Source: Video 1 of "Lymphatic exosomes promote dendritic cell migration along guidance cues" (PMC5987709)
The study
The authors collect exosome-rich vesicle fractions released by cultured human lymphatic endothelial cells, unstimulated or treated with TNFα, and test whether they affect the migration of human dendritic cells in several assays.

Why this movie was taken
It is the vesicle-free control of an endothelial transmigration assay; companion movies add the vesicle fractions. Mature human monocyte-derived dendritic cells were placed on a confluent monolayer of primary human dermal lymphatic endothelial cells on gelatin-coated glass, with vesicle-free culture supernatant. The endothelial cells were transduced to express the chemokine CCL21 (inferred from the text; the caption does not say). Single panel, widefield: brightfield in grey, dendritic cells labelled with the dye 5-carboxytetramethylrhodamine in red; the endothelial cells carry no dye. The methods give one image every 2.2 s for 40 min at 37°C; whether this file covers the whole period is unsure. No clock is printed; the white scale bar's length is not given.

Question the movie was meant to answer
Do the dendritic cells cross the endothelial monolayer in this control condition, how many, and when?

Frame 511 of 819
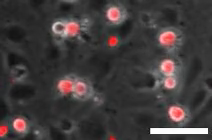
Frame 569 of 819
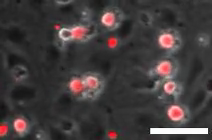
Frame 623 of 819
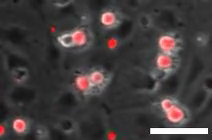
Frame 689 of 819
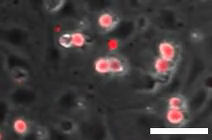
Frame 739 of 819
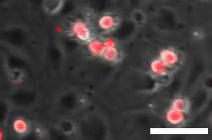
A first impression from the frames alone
Several independent dendritic cells converge on the neighbourhood of one possibly dying body. Seen: the lower-left pair makes a long, fairly persistent approach ending in contact with the body. Over the same period the upper-left cell with its undyed partner and the uppermost cell approach the same neighbourhood, so by about frame 748 five cells lie within a few cell diameters of it. The notes describe searching without a shared gradient early on, but the late paths look more directed. Inference: a damaged cell could release attractants such as nucleotides or lipids, or early arrivals could recruit others. A local endothelial CCL21 source or chance could give the same result. The cells on the other side of the field do not join, so any cue would be short-range.

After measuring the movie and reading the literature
One cell pair reaches debris; wider convergence doubtful
One of three cell groups said to converge on a bright red particle really did reach it and drag it along, while the other two never touched it and a cell nearby left, so there is no good evidence in this one movie that the particle sent out a distress signal.

The first reader saw several dendritic cells gather near a small bright red body and suggested that a dying cell might be calling them. The tests that would show this (a viability dye, blocking receptors, a second field) cannot be run here, so the cause stays untested.

The body arrives late: a red blur drifts in at frames 23-35, sharpens and settles by about frame 50. It may be debris or a dead cell.

One of the three named groups makes a real approach to contact. The lower-left pair closes from 117 px (about 100 µm) to contact between frame 49 and about 703-725, straight at the end, then drags the body along. The other two are weaker. The upper-left cell was directed toward the body in frames 353-569, then stalled 31-38 px away and closed on the uppermost cell instead. The uppermost cell was 22 px away at frame 125, wandered to 34, came back and never touched it. A fourth cell that had been 35 px away left.

The summed approach is mildly unusual when tracks are rotated at random (p about 0.01). Without the lower-left pair it is 0.07-0.08, and allowing for free choice of site it is 0.03-0.11. The window was chosen afterwards. The best convergence point lies among the cells, not on the body.

Video 3 has parked bodies too. My first reading, that its cells move away from them, was wrong in part, because one body was itself still drifting. Re-tested after settling, 1 of 12 overlapping tests gives p below 0.05 (three cells, 5-7 px nearer), and no cell reaches a body. This is no repeat, but few cells and a different vesicle treatment make it a weak negative. Three cells there also clustered where there was no body. Video 2 has no parked body.

The simplest account is that these cells crawl, meet and stick, and one pair met debris. Spontaneous clustering of this cell type is documented (PMC6783514), and uneven CCL21 release is a known guide to preferred endothelial spots (PMC11294460), which remains a fair rival. The source paper counts crossed cells in Fig. 4 d-e and, in the passages, figure panels and supplement I read, says nothing of clustering or bodies.

Verdict: one persistent approach seen; convergence on the body overstated; a dying-cell signal not supported, though not excluded. One pair in one field cannot carry it.

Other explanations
1. Uneven endothelial CCL21 (for example a multicellular junction) near this spot draws several cells: about 17%. For: CCL21-transduced endothelium; PMC11294460. Against: no crossing at the spot; junctions and CCL21 not visible. Needed test: junction stain and CCR7 block; cannot be run here.
2. The body releases a short-range attractant: about 10%. For: one approach to contact with pick-up; rotation p about 0.01; one Video 3 window at p = 0.012. Against: uppermost cell stays mostly 20-34 px away without contact; upper-right cell leaves from 35 px; p 0.07-0.08 without the lower-left pair; 11 of 12 Video 3 tests show nothing. Needed test: viability dye, single-cell damage, purinergic block; cannot be run here.
3. Early arrivals chemically recruit others: about 5%. For: best convergence point lies among the cells. Against: no ordered response shown.
4. Drift or tracking artefact: excluded as the main cause; drift is about 5 px against about 100 px of approach by the pair. It could matter for the smallest moves of the uppermost cell's track.

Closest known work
Nearest opened: PMC6783514 (passages): human monocyte-derived dendritic cells form homotypic clusters, more on non-adherent surfaces, reduced by blocking CD18. Same: this cell type clusters on its own. Differs: 3-day culture dish, no endothelium, no paths.
PMC11294460 (abstract and passages): CCR7/CCL21 guides dendritic cells to lymphatic endothelial multicellular junctions, where they cross. Same: local endothelial CCL21 sets preferred spots. Differs: endpoint is crossing, no debris.
PMC8399938 (passages): dendritic cells migrated to a layer with bacteria-laden neutrophils, not to neutrophils alone. Same: dendritic cells approach cells they may take up. Differs: infection, bulk 3D layers.
Not opened, summaries only: PMC10407253 and PMC8437435 (neutrophil hotspots); PMC4272370 (review, nucleotides from injured cells).
Left as new: one pair reaching and dragging a settled body, seen once; not a general finding.

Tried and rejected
Corrected on re-check: my first Video 3 summary (mean 9 px recession over 12 pairings; a cell going from 13 to 62 px from a new body) was misleading, because that body was still drifting after landing, from row 32, column 81 to row 12, column 58 by frame 401. It is withdrawn and replaced by the settled-body test.
Other parked bodies in the main movie: small body near the upper-left cell, distance 22 to 18 px, partly because the body moved, no contact; bottom-edge body, lower-left pair 73 to 59 px (frames 275-659), so the pair neared this body too; left-edge body, nearest cell 11 to 21 px. These neither repeat nor cleanly refute.
Tracks use hand-set anchors snapped to automatic detections; automatic linking gave the same long tracks for the main cells. Patch tracking for drift worked at only some patches. The method does recover the visible approach of the lower-left pair.

